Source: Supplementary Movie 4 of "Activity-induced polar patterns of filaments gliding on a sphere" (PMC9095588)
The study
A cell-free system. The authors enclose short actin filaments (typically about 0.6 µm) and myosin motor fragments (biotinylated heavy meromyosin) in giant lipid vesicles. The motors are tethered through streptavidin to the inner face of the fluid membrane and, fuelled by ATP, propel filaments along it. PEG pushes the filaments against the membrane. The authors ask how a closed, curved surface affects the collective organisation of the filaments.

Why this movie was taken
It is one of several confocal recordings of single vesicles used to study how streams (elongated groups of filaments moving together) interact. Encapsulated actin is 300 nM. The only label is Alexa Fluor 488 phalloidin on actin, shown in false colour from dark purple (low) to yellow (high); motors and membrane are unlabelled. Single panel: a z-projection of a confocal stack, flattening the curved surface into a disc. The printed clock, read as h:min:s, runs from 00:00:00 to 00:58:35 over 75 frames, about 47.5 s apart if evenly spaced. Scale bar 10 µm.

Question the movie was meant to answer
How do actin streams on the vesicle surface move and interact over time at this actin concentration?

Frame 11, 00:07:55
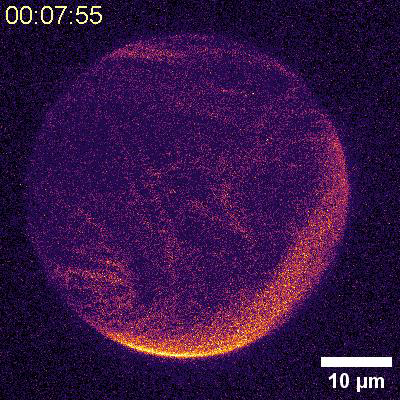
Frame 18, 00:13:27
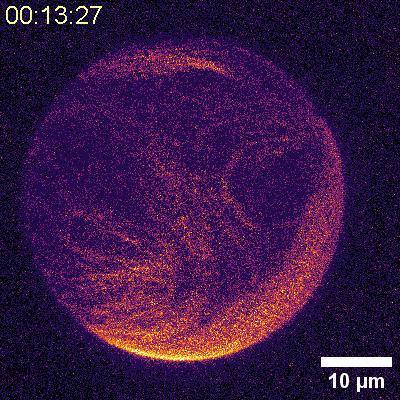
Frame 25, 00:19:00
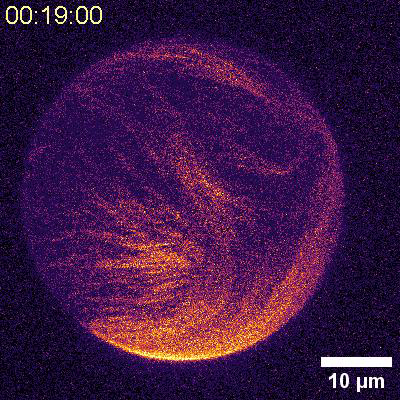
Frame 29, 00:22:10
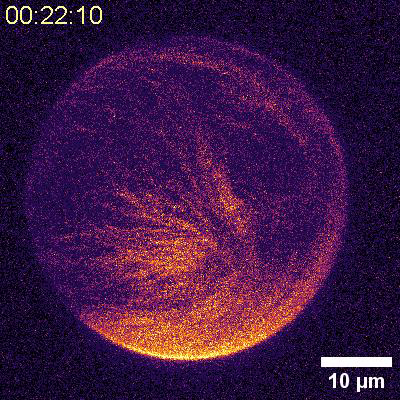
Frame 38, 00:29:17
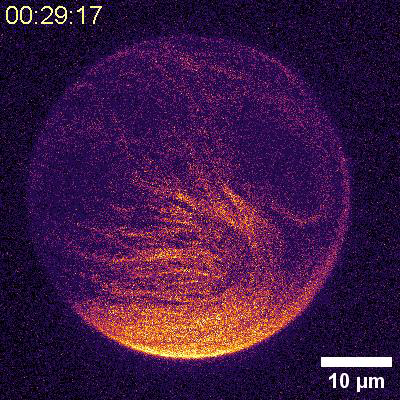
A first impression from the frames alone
The early kinked arc and the late elbow form at nearly the same place and curve around the same actin-poor hollow. Seen: between about 3 and 15 min a thin C-shaped arc bends near the middle and opens toward the main band's flank. From about 35 min the much denser central stream bends at an elbow whose apex, judged by eye within the vesicle outline, lies within roughly 1-2 µm of that spot and opens the same way. Different filaments at different densities therefore turn around one site half an hour apart. The notes treat the two bends as separate. Inference: the hollow may be a lasting membrane or motor inhomogeneity (motor-poor patch, lipid domain, local curvature or adhesion site) that steers streams. Alternatively the global alignment pattern may keep re-creating a bend there. A fixed site would also limit how much the vesicle can have rotated.

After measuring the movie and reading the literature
Actin streams keep bending near one spot
In one lipid vesicle, first a thin and later a dense group of motor-driven actin filaments bends around nearly the same place for about an hour, while other parts of the pattern drift by many micrometres.

Actin filaments pushed by membrane-bound myosin gather into streams that turn, merge or jam. The first reader noticed that a thin early arc and a dense late elbow bend at one place. Two tests that would decide the cause cannot be run here: the movie is flattened, so front and back faces are not separated, and motors and membrane are unlabelled.

The observation largely holds, in one vesicle. After registering the outline, the ridge on one row through the apex stays within 8 pixels (1.1 µm) in 15 of 15 time blocks, and no rotated control of 60 gave so persistent a bright spot. None of five other movies has a comparable spot. A template of the site differs by about 1.4 µm between early and late frames. The position along the stream is less certain: automatic apex finding was unstable and one version places the late bend up to 6 µm away.

The picture of two separate events half an hour apart needs correcting. The site is continuously occupied. Around 15-18 min the dense stream converges on the arc's apex, the lower arm joins it and the upper arm peels away; the apex shifts aside by about 3 µm and returns.

Meanwhile other structures move. The bright band turns by 38 degrees, and the tip of the bundle fan, the defect the authors marked, advances about 8 µm at 4-5 nm/s by a coarse measure, near their 5-10 nm/s. The bend is thus more stationary than its neighbours.

Why it stays is untested. The hollow as a forbidden patch is unlikely: filaments cross its upper part until about 19 min, its far border changes, and a DOPC membrane should not form lipid domains (inference). The plainest reading, about 58%, is a slow bend of the jammed pattern handed from old filaments to new ones. Against it, the early arc is sparse, and a globally jammed vesicle showed no such persistent ridge by the same score. A small anchor at the apex is put at about 22%, a front-back coincidence at about 12%.

The source figure shows the hollow and the elbow but marks only the other bend, and the passages read do not discuss a repeated site. The nearest results are the paper's own slow jammed defects, and stable defects that steer successive filaments in a flat mixed system (PMC9894751). What is left as new is one example of a bend that outlasts a change of the filaments forming it. The unprojected stack, labelled motors and membrane, and more vesicles would decide.

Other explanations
(a) Local membrane or motor anchor (sticky patch, inactive motors, aggregate, tube, unlabelled inner vesicle): about 22%. For: the strongest fixed ridge of 6 movies, present from the first block, while band and fan move relative to it. Against: 3 µm excursion at handover; no constant bright object. Untested: motors and membrane unlabelled.
(b) The whole hollow as an excluded domain: about 5%. For: smooth concave edge, loop around it at f31-42. Against: filaments cross its upper part to about f25; the membrane is DOPC plus a biotin lipid, so phase domains are not expected (inference). Local curvature untested: the outline finder fails where bright bands lie.
(c) Front and back faces coinciding in projection: about 12%. For: flattened projection; opposite faces would be about 60 µm apart. Against: unbroken ridge and apparent merging, neither conclusive.
(d) Camera, drift or display artefact: about 3%. Against: follows the vesicle in x and absent from 5 movies. For: y uninformative.
(e) Rotation of the whole vesicle: a 38-degree in-plane turn, as the band suggests, would shift the site about 4 µm (arithmetic). The template shows about 1.4 µm net, so a shared turn is disfavoured; smaller rotation is not excluded.

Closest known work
Nearest: PMC9095588 (source, opened). Same system; reports slow defects in partly jammed and nearly immobile ones in globally jammed vesicles. Left as new: a second, unmarked bend in this one vesicle that stays while the filaments forming it change.
PMC9894751 (opened, passages): microtubules steered repeatedly by +1/2 defects of a passive actin nematic that are stable in space and time. Same: fixed orientational features redirect successive filaments. Differs: a second, passive nematic on a flat bilayer.
PMC11129142 (opened, passages): etched trenches steer actin swarms; imposed topography on glass.
PMC8017684 (planar predecessor): attempted, not available; not tested, so a planar precedent is not excluded.
PMC5507919, PMC5121334, PMC7474073 (search abstracts only): defects on curved shells, and geometric pinning of lipids.

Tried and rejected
Structure-tensor winding numbers: too noisy in sparse areas; positive charges inside the early arc near (230-250,146-154) in several windows, none at the late elbow, so no defect identity is claimed. Circle fit to the hollow edge: radius 3.1-8.1 µm, unstable; curvature apex unstable. Kymographs along arc, elbow and loop: best shift 0 px/frame, smoothed and coarse in time, so flow direction is unresolved. Outline indentation: edge finder captured by bright bands. First registration script failed on unpacking and was rerun.

